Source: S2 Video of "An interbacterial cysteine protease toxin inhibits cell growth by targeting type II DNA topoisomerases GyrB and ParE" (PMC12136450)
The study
The authors examine Cpe1, a predicted papain-like cysteine protease that some gram-negative bacteria deliver into neighbouring bacteria, and Cpi1, the immunity protein encoded beside it. They combine structural work, biochemistry, competition assays and microscopy.

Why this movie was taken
It is part of the basic test of what the Cpe1 toxin domain (Cpe1tox) does when made inside E. coli. The cells carry wild-type Cpe1tox on an inducible plasmid and sit on a 1.5% agarose pad containing the inducers (arabinose, IPTG) and antibiotics. The strain is probably the lab strain BL21 (DE3), but the caption does not say. Companion movies show empty vector, a catalytic mutant (C362A), and Cpe1tox made together with Cpi1. This is a single panel of live phase contrast imaging (60x objective), with no fluorescent marker. Frames are 10 min apart; there are 16 frames, and the printed clock, apparently days:hours:minutes, runs from 0 to 2 h 30 min. Scale bar 2 µm.

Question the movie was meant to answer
How do the growth, shape and division of E. coli cells behave over time while they express Cpe1tox?

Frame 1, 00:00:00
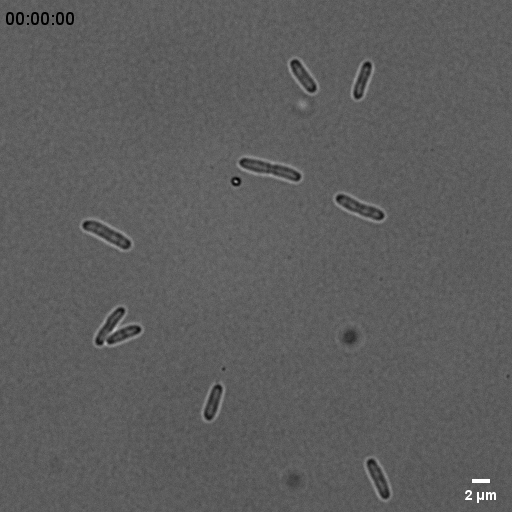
These E. coli rods have just been placed on inducer and are still organised for ordinary growth and division, with no visible sign of poisoning. Normally a rod elongates by inserting new peptidoglycan along its side wall, guided by MreB, while it copies and separates its chromosome. FtsZ then assembles a ring at midcell, and the division machinery builds the septum between the two nucleoids.

The nine cells span that cycle. Most are straight, smooth and about 4-6 µm long, two lie in a V and are probably recent sisters, and the longest, near 7 µm, has a clear midcell constriction. Another long rod narrows slightly at its middle, probably an earlier stage of division. All are phase-dark with intact outlines, so their cytoplasm is dense and retained.

Arabinose and IPTG should now be switching on the plasmid, so Cpe1tox is being made inside the cell without Cpi1 to neutralise it. A papain-like protease would cut host proteins, and the affected process should show in how the cells fail. A wall or envelope target could give bulging or lysis, a block in division or chromosome separation could give filaments, and a block in biosynthesis could simply stop growth. The already constricting cell will test whether division in progress can finish.

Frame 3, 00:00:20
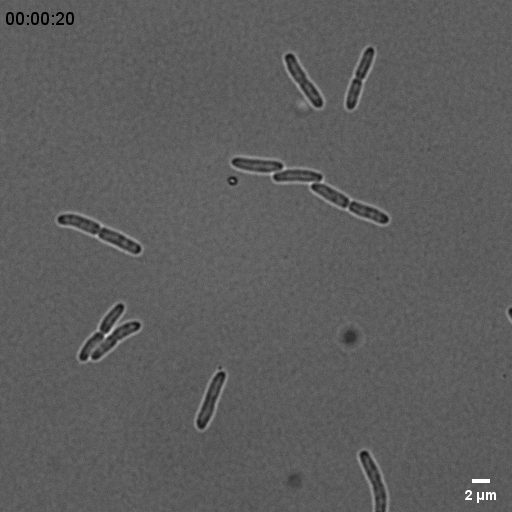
The cells are still growing and dividing vigorously, so any Cpe1tox made so far has not stopped wall synthesis or septation. Single rods that can be followed lengthen about 1.5- to 1.65-fold in 20 min, for example from roughly 4.5 to 7 µm, a doubling time near 30 min. Their width stays even, and none bulges or loses its dense cytoplasm.

The test cell passes: its constriction separates into two daughters by 10 min, and by 20 min their new poles have slipped past each other as both elongate. The cell that narrowed slightly at the start also divides, as do the long rod beside the V pair and one member of that pair. Its partner and the two uppermost cells, with no clear constriction at first, are now pinching at midcell. Division is therefore still being initiated, not just finished.

The toxin is probably still accumulating, or its target pool is not yet depleted; the frames cannot separate these.

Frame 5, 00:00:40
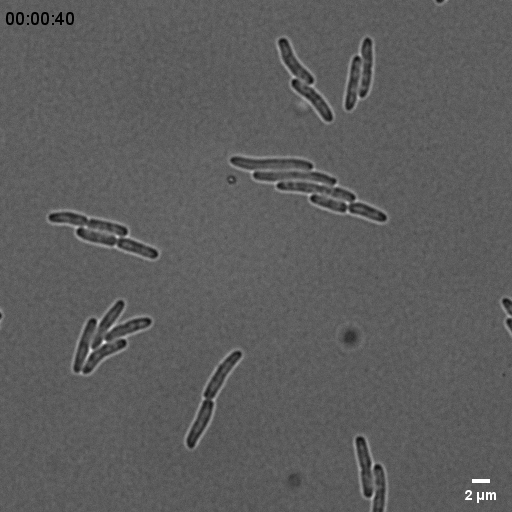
Cpe1tox still has not slowed wall growth, but a few cells may be starting to delay division. Followed cells or sister pairs lengthen about 1.6- to 1.8-fold in 20 min, at even width and without bulging or loss of dense cytoplasm. The cells pinching at 20 min, including the second V member and the two uppermost cells, have all separated by 30 min.

New septa still form. Both sisters in the leftmost pair divide again by 40 min, making daughters near 4.5 µm, as does the end cell of the central row.

The other three rods in that row are 9 µm or more, with no clear constriction. They match or exceed the roughly 9 µm their dividing relatives had reached, and one is the dividing end cell's sister. Elongation may be starting to outrun septation there, as blocked FtsZ assembly or chromosome separation could cause, but ordinary variation in division timing would look the same. The next frames should tell.

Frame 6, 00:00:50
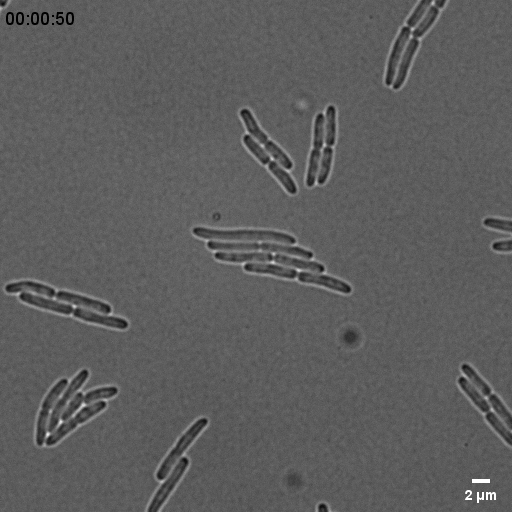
These cells are still assembling and completing septa in most lineages, which weakens my earlier suggestion that division was starting to lag. Two of the three long rods in the central row have now split at midcell into daughters of about 5.5-6 µm, so they were mostly just late. All four of the uppermost cells have also divided, and in the fan-shaped cluster one cell has separated while others pinch at midcell.

Elongation keeps pace: rods that can be followed lengthen about 1.25-fold in 10 min, still a doubling time near 30 min, with even width and dense cytoplasm. Wall synthesis and biomass production therefore look unimpaired.

The exception is the remaining long rod of the central row, which has grown from about 9 to 11 µm without a clear constriction. It could be the first cell to feel Cpe1tox, perhaps because it makes more toxin, or it could be a spontaneous division failure. One cell cannot distinguish these.

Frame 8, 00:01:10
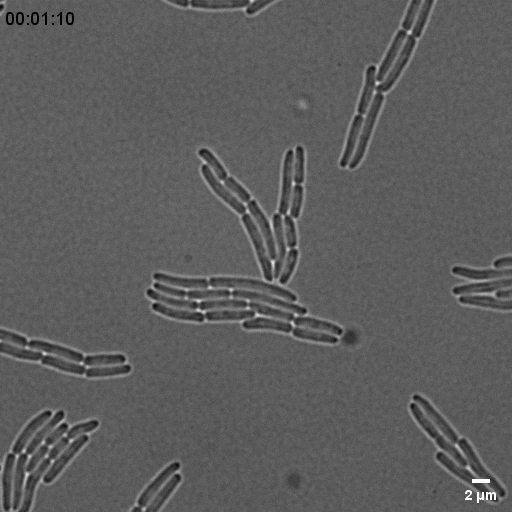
The suspected first casualty of Cpe1tox can still divide: the 11 µm rod at the edge of the central row septates by 60 min, so it was late rather than blocked, and my earlier suspicion weakens. Its septum formed off-centre, leaving daughters near 5 and 8.5 µm. That is probably a choice among several gaps between nucleoids in an over-long cell, though no DNA is visible. The larger daughter is now near 10.5 µm without a clear constriction, so this lineage still runs long, and the right-hand cell of the next file reaches about 8.5 µm undivided.

Elsewhere division continues. The descendants of the two uppermost cells now form two files that meet in a large V, and three of them split into daughters of about 3.5-4.5 µm, while their 7 µm relatives have yet to. The fan-shaped cluster from the original V pair septates too. Followed lineages lengthen roughly 1.4- to 1.8-fold in 20 min at even width and with dense cytoplasm.

Growth now pushes the two arms of this large V against the central row. Any toxin effect remains indistinguishable from uneven division timing.

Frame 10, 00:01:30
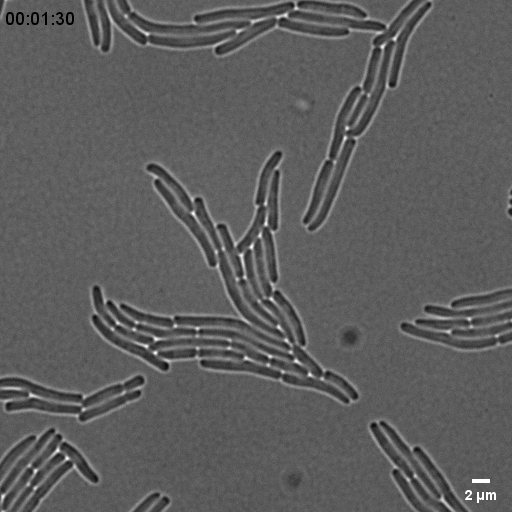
Several E. coli lineages now keep elongating without dividing on time, so a division delay looks more credible than when it rested on one late rod. The 10.5 µm daughter in the central row reaches about 14 µm with no clear septum, its neighbour grows from 8.5 to about 11 µm, and two cells of the large V go from 7-8 to 11-12 µm. Similar long rods have grown into view along the top edge.

Wall synthesis continues: most followed rods lengthen 1.3- to 1.65-fold at even width, without bulging or lysis. Division is not abolished. Short cells still form in the lower central files, and one 12 µm V cell sits beside relatives that have split. In the leftmost lineage, beside the fan cluster, a rod divides off-centre, leaving a tip daughter of about 2.5 µm, and its neighbour pinches at a matching place.

Cpe1tox is probably impairing division unevenly, either at the FtsZ machinery or through chromosome replication or separation that keeps midcell blocked. Without a DNA marker these remain guesses.

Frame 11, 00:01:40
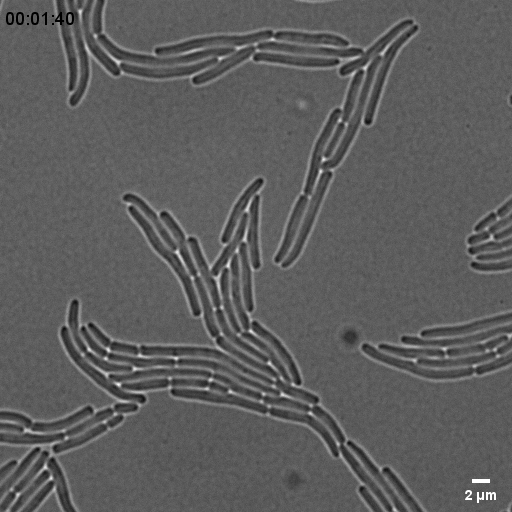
The cells now show a mixed division defect: some rods skip septation while others cut off very small daughters. The longest central-row rod reaches about 16 µm without a clear septum, and several rods along the top edge reach 13-16 µm, lengthening about 1.15- to 1.25-fold at even width. Wall growth therefore continues. At the same age, control cells (empty vector, C362A, or Cpe1tox with Cpi1) are mostly 3-6 µm rods, so the long rods go with active, unneutralised toxin.

The septation machinery still works. The 12 µm V cell splits near its middle into daughters of about 7 and 7.5 µm, so delay need not be permanent. In the lower central row, however, a rod divides off-centre and leaves a cell near 2 µm, and the leftmost lineage pinches off a second tip cell of similar size. Its 2.5 µm predecessor has barely lengthened.

Together this looks less like a simple FtsZ block than misplaced division. In other E. coli, an unseparated nucleoid at midcell blocks Z-ring formation there [PMC4396457], and division beyond the DNA can yield small cells lacking it. That is my leading guess here, but a Min-type placement defect could look similar without a DNA marker.

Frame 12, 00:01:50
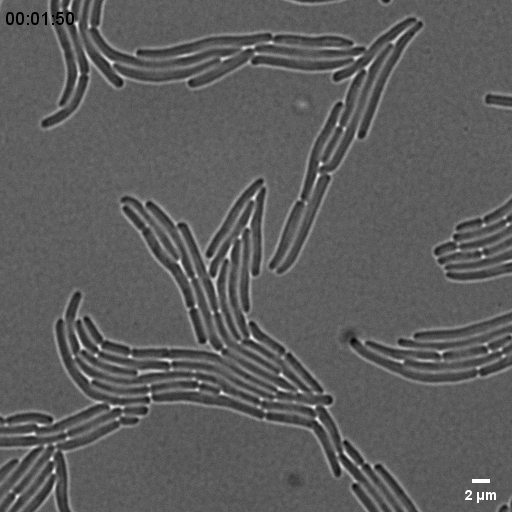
Septation in these cells is now shifting toward the ends of over-long rods, which strengthens the misplaced-division reading. The clearest case is an outer V rod of about 14 µm that divides twice within 10 min, cutting off cells near 3 and 4 µm at its two ends and leaving an undivided middle of about 10 µm. The 16 µm central-row rod now constricts roughly 4 µm from one pole, and a lower-right rod sheds a cell near 3 µm.

The earlier 2-2.5 µm cells, including both tips of the leftmost lineage, have barely lengthened, while long neighbours grow about 1.15- to 1.2-fold. Stalled growth would fit cells that received no chromosome. Classic Min-mutant minicells are usually shorter than these, so the cells probably divide beyond a central mass of unseparated DNA, though phase contrast cannot show it.

Placement is not always terminal: an upper-left rod splits into two long daughters. Envelopes remain intact, so wall failure still looks unlikely.

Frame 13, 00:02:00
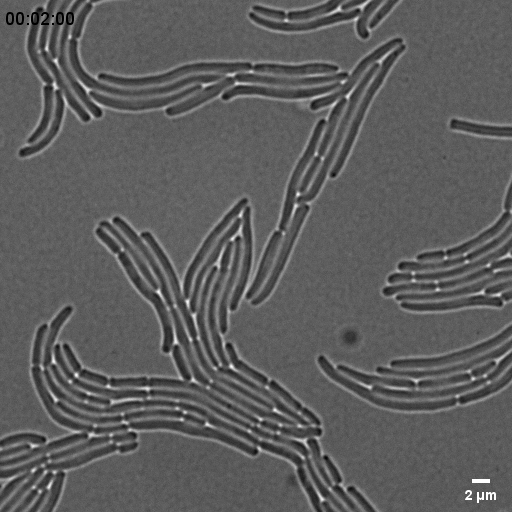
These over-long cells keep dividing near their ends while their middles stay undivided, now in a second clear lineage. The outer curved rod of the central bundle, about 16 µm, splits twice within 10 min into cells of roughly 4.5, 10 and 4 µm. The 16 µm rod's end constriction has deepened, cutting off about 4.5 µm and leaving a filament near 14 µm.

FtsZ machinery therefore still assembles and completes septa, probably wherever no DNA blocks it. Paired end divisions suit a central mass of unseparated chromosomes that inhibits septation over it, though without a DNA marker a placement fault remains possible.

Elongation becomes uneven between lineages. The middle part of the end-trimmed V rod still gains 1.25-fold in 10 min, to nearly 13 µm, while a 12-13 µm rod in the file that entered from the upper right gains only a few percent. The 2-3 µm tips of the leftmost lineage hardly grow yet stay dense and intact, as expected if they lack a chromosome. Wall failure is still not seen.

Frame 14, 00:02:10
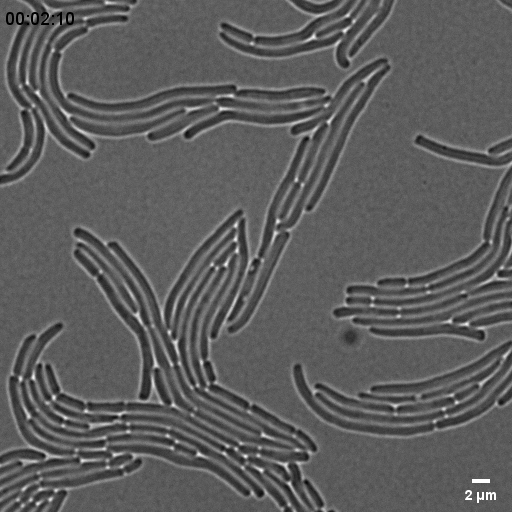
The first of these cells now show internal damage, while relatives keep growing. In the file that entered from the upper right, beside the V's right arm, a rod that was evenly dense 10 min ago has two bright gaps inside its still continuous outline, and has shrunk from about 8 to 7.6 µm. A long rod in the curved lower-right bundle opens a similar gap where it was evenly dense before. This fits the membrane pulling away from the wall with lost turgor; one gap may lie at a septum in progress. Neither rod bulges or empties, so a bursting wall is unlikely. The damage is probably a late consequence of the toxin.

Elongation is now very uneven. The end-trimmed V rod grows from about 13 to 15 µm, but a 13 µm neighbour of the damaged rod hardly lengthens. The central-row filament, about 14 µm beyond its 4.5 µm end piece, has also nearly stopped. The small V-arm daughters, near 3 and 4 µm, gain little.

Misplaced division around unseparated chromosomes remains my leading guess for the filaments.

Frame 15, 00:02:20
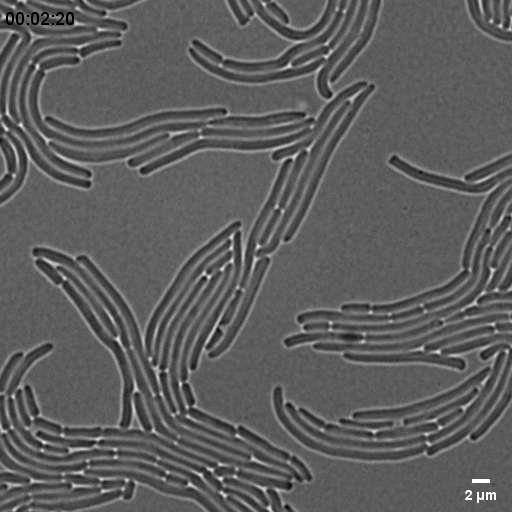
The signs of internal damage persist and spread, while other cells still grow and divide. In the damaged rod beside the V's right arm one gap has refilled, but the other now parts two dense bodies, about 4.5 and 2.6 µm, with angular facing ends. In the curved lower-right bundle the bright gap has widened to about 1 µm, with the wall outline continuous across it. A finished septum would pinch the outline and bring two rounded poles together, so the cytoplasm has probably shrunk from the wall, perhaps at an attempted division site. A rod in the right-hand cluster has a smaller bright pit. No cell empties.

Septation continues nearby. At the V's base a long rod cuts off a 4.5 µm cell, and in the curved bundle a rod of about 9 µm splits into roughly 3.3 and 5.2 µm. The outer V rod, its ends already removed, elongates from about 15 to 18 µm, and filaments at the top edge and in the curved bundle reach nearly 21 µm. The central-row filament stays near 14 µm. Wall synthesis and FtsZ assembly therefore persist in some lineages, with unseparated chromosomes still my leading guess.

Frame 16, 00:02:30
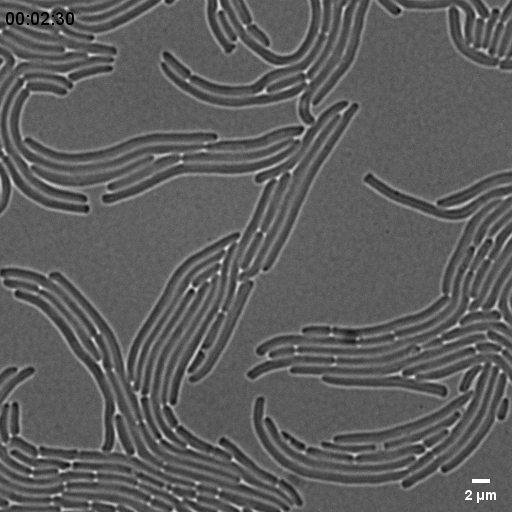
Most cells end the movie intact, but with division badly out of step with growth and a few showing internal damage. In the V's left arm, two neighbouring long rods appear to cut off small cells near 4 and 2.5 µm at their basal ends. The outermost rod has stayed undivided since it lost both ends and gains about 1.2-fold again, to about 22 µm. Other lineages have nearly stopped: the central-row filament stays near 14 µm, and the small cell at the V tip does not lengthen.

The two bodies of the damaged rod remain apart within a shrinking outline, about 7.3 µm overall. The gap in the curved bundle persists, and a small dense cell there now has bright bays along one side. These probably mark cytoplasm pulling away from the wall. No cell visibly bursts.

By this age cells with empty vector, C362A, or Cpe1tox with Cpi1 have filled their fields with short rods, so the filaments and growth loss depend on active, unneutralised toxin. Cpe1tox probably cuts a protein needed to copy or separate chromosomes, perhaps a topoisomerase such as gyrase or topo IV, rather than FtsZ or the wall machinery. DNA staining would be needed to test this.

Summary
E. coli normally couples side-wall growth, chromosome segregation and FtsZ-driven midcell septation. Here wall growth and septation persist at first while their coordination fails. From 0 to 50 min the cells behave almost normally: rods double in length about every 30 min, constrictions complete and new septa form near midcell. From about 70 to 90 min several lineages elongate without dividing on time, and rods reach 13-16 µm by 100 min. From 100 to 120 min long rods increasingly divide near their ends, sometimes at both, leaving long middles and small 2-4 µm cells that grow little. By 120-150 min elongation is very uneven: some filaments keep growing to about 22 µm while others have nearly stopped. From 130 min a few cells develop bright internal gaps, probably cytoplasm pulling away from the wall. Width stays even and no cell visibly bulges or bursts. Cpe1tox probably disables chromosome replication or separation, so that unseparated DNA blocks central septa. No DNA is visible, so this remains inference.

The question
The movie answers the descriptive question clearly: during induction of Cpe1tox, E. coli keeps elongating but divides late and in the wrong places, giving a mixture of filaments and short cells. The 0 and 50 min frames show near-normal growth and division, 100 and 120 min show filaments beside small end-cut cells, and 150 min shows filaments of 20 µm or more with outlines still intact. The companion movies tie this to Cpe1tox activity. Cells with empty vector, with C362A, or with Cpe1tox and Cpi1 are mostly 3-6 µm rods at 100 min and fill the field by 150 min, when the toxin field is only a little over half covered. Pad conditions or making an inactive toxin therefore do not explain the filaments or the slowing. Each condition is a single field, and none identifies the target.

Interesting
1. Some filaments divide at both ends within 10 min (110 and 120 min). A central mass of unseparated DNA may exclude septa; a Min-type fault is the alternative. Moderate confidence. Image DNA and FtsZ together. Removing SlmA alone would be a weak test, because a replication-inhibited, unseparated nucleoid blocks Z rings without SlmA or the SOS response [PMC4396457].

2. Small end-cut cells of 2-4 µm grow little or not at all but mostly stay dense. They may lack a chromosome, or carry damaged DNA. The slow growth is fairly certain, its cause is not. Label DNA with HU-GFP.

3. Late growth differs sharply. The end-trimmed outer V rod grows from about 10 to 22 µm between 110 and 150 min, while a rod in the neighbouring file goes only from 12.3 to 13.1 µm. Toxin dose, cell-cycle stage at induction or crowding could explain this. The difference is clear but the cause is a guess. Track single cells in a mother machine with a co-expressed reporter.

4. Bright gaps inside a few cells from 130 min suggest lost turgor or membrane damage, possibly at attempted septa. They are clear in at least two rods; the cause is unknown. Combine a membrane dye with propidium iodide.

